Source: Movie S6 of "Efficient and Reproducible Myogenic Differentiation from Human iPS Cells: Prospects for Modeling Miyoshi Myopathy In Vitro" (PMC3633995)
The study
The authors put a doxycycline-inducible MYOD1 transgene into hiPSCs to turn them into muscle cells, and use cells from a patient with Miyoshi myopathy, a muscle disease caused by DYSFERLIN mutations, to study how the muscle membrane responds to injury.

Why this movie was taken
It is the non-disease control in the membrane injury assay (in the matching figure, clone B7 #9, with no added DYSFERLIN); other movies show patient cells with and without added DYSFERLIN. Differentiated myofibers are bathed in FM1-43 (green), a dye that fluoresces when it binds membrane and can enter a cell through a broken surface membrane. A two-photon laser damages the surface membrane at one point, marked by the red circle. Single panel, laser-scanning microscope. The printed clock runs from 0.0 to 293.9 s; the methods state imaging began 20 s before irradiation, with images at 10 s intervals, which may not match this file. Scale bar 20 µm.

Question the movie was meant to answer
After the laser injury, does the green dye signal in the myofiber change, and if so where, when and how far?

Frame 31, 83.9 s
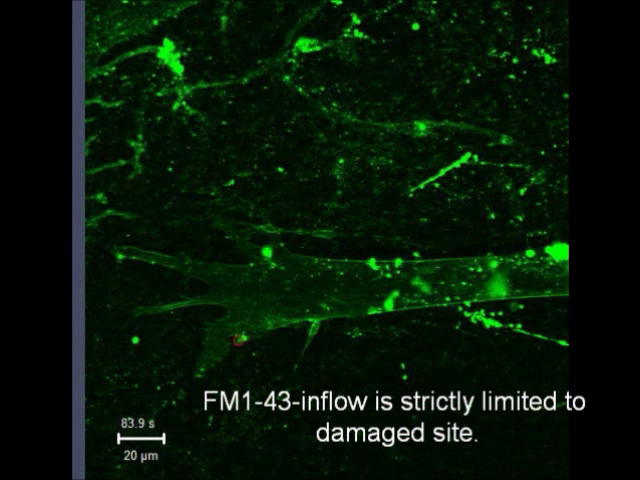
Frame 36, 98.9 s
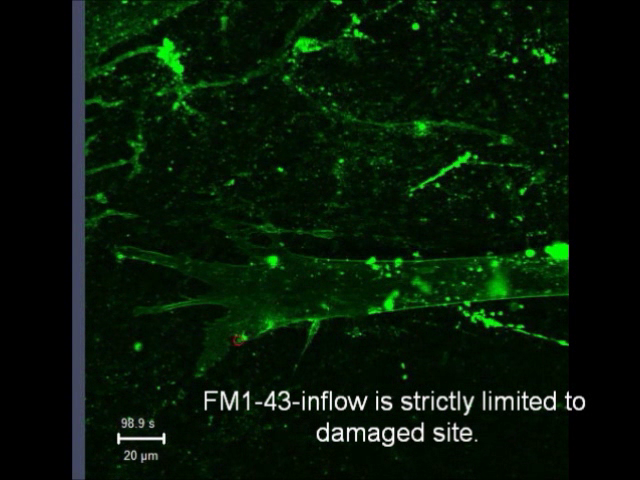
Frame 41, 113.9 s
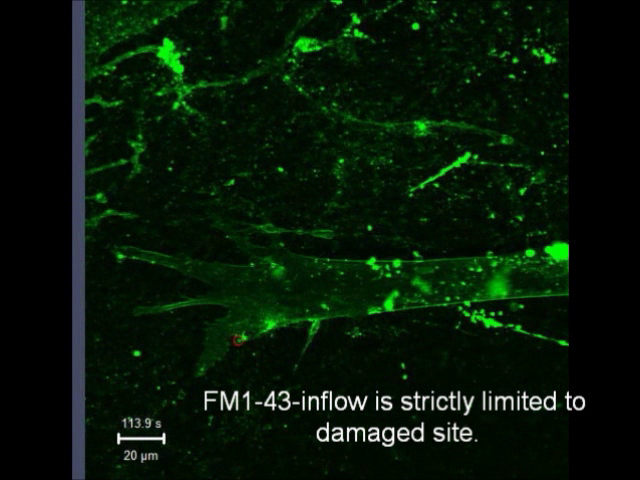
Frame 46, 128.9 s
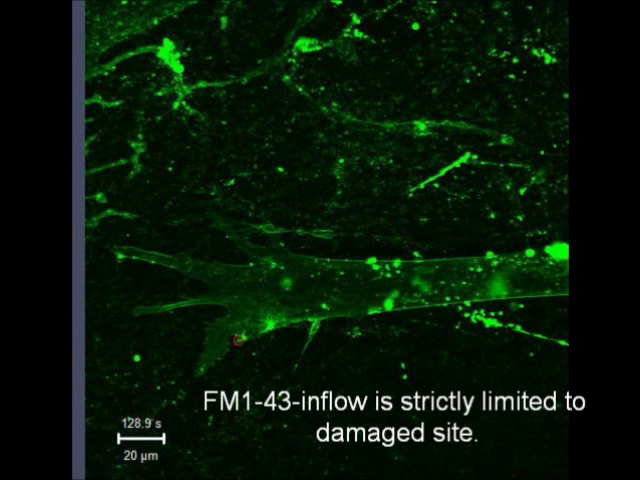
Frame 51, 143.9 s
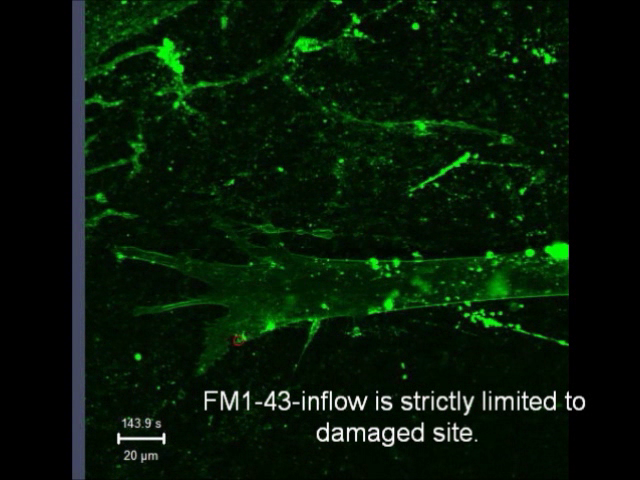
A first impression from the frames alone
A second dye patch rises and falls on the same margin more than a minute after the first retreated. Seen: a faint point at 83.9 s grows in place to a spiky patch of about 37 µm² with a graded haze by 128.9 s, then contracts by 173.9 s to a compact remnant that persists. It lies near the outer reach of the 8.9 s patch and close to the streak left at 23.9 s. Inference: it could be a delayed secondary rupture that then reseals, calcium-triggered membrane uptake or exocytosis at the edge of the injured zone, or a membrane fold passing through focus. A delayed rupture would mean the first repair left a weak or tense stretch of sarcolemma. Against a fold alone is the haze reaching several micrometres into the cytoplasm. The background predicts only one site of inflow.

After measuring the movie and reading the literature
Second dye patch appears beside a healed wound
In one filmed human muscle cell, more than a minute after the laser wound's dye patch had shrunk, a second patch of membrane dye appeared 14 µm along the same edge, spread into the cell and shrank to a blob; whether the membrane broke again there is untested.

What cannot be decided comes first. Whether the membrane broke a second time needs a soluble dye added late, a calcium reporter or z-stacks; this film has one dye in one plane. The event was seen in one control cell and has no clear repeat in two related films.

What is seen is firm. After the laser hits the lower edge, dye enters in a patch of about 82 µm² at 8.9 s, shrinks to 19 µm² by 23.9 s and leaves a remnant at the lesion. Later, 14 µm along the same edge toward the cell body, signal jumps between 83.9 and 98.9 s, peaks at 128.9 s with about 47 µm², and shrinks by 173.9 s to a compact blob that remains. The field is registered to 0.2 px, the lesion does not brighten, and seven of nine other margin boxes stay within ±7 grey against +103. A drifting ball going out of focus gives round, short haze; the patch spreads 8-9 µm into the cell and only weakly outward. The nearby edge does not retract.

The cause is open. The order of haze, retreat and remnant copies the laser site, and the new site lies about 3 µm from the last streak of the first patch. A second breach that seals (38%) fits this. Membrane traffic at the border of the damaged zone fits almost as well (37%), because FM1-43 brightens on any newly exposed or internalised membrane. A ruffle over the cell remains possible (18%).

Several measurements count against my reading. Rise and decay take about 45 s each, slower than the first event. In the rescued cell (S5) a hazy border focus rises and falls too, but it begins with the first dye front and never returns to baseline, which suits traffic rather than a late hole. Processes of unwounded neighbours start to bead and brighten at about the same time, so general stress may contribute. The patient cell (S4) fills completely and cannot test the point.

The paper describes focal uptake only, shows this cell at 0 and 20 s, and measured the damage site. The nearest opened result is secondary calcium influx after patch sliding in large zebrafish wounds, ending in death. What is left as new is one delayed, separate and self-limited dye patch in a control human cell. Ten searches of titles and abstracts found no match, which cannot exclude mentions in full texts. It qualifies the film's caption, 'strictly limited to damaged site', for this one cell.

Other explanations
1. Membrane traffic or uptake at the border of the damaged zone, without a second hole: about 37%, nearly equal. For: dye properties; total signal drops while a compact remnant stays; S5 border focus that rises and falls; late endosome/lysosome exocytosis near and far from wounds in endothelial cells (PMC10161044). Against: published recruitment starts within seconds and converges on the wound, whereas this starts abruptly near 90 s at a separate point.
2. Ruffle, bleb or fold passing through focus, perhaps from general stress: about 18%. For: spiky radiating shape, one plane, neighbouring processes beading from about 98.9 s. Against: graded haze 8-9 µm inward, margin next to it (x=278, 284) steady to within 1.5 px, no field shift. A ruffle over the cell is not excluded.
3. Settling debris: about 5%. For: bright balls drift through and some may land; a separate punctum appears at (323,305) around 98.9-113.9 s. Against: the tracked ball's defocus is symmetric and short, and it is 22 µm away at 113.9 s.
4. Drift, display, compression or splice: about 2%.

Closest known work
Nearest: PMC5031802 (opened). In zebrafish myofibres with larger lesions the repair patch may slide, followed by secondary calcium influx, contraction and death. Same: a second event after an apparent first seal. Different and left as new: a separate point 14 µm away, self-limited, in a human control cell that does not visibly fill or contract by 294 s; entry itself is unproven here.
PMC8877144 (opened passages): laser-wounded human myotubes; annexin A4 recruitment starts about 20 µm away and travels to the wound, cap by about 90 s. Different: protein moving to the wound, not a late separate dye patch.
PMC10161044 (opened passages): wound-triggered exocytosis, early endosomes near the wound, late endosomes/lysosomes near and far. Different: cell type, timing, markers.
PMC3776555 (opened passages): lysosome exocytosis and caveolar endocytosis in wounded muscle; no delayed second patch in the passages read.
PMC6594621 (opened passages): FM1-43 laser assay in C2C12 cells; no second site in the passages read.
PMC7409186, PMC7565960, PMC9431694, PMC3413670: titles/abstracts only.

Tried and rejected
Edge retraction: margin steady. Landing ball: real drifting ball as control has symmetric haze. Global focus, gain or drift: not seen. Regrowth of the first patch: site fell to 66 by 68.9 s and the lesion did not rise. S5 as a full repeat: border focus is continuous from the first dye front; lesion-side hit is moving strands. My first-draft statement that no other place on the fibre rises and falls like this was too strong: the detector gives other hits, several on ball paths, and not all were inspected.

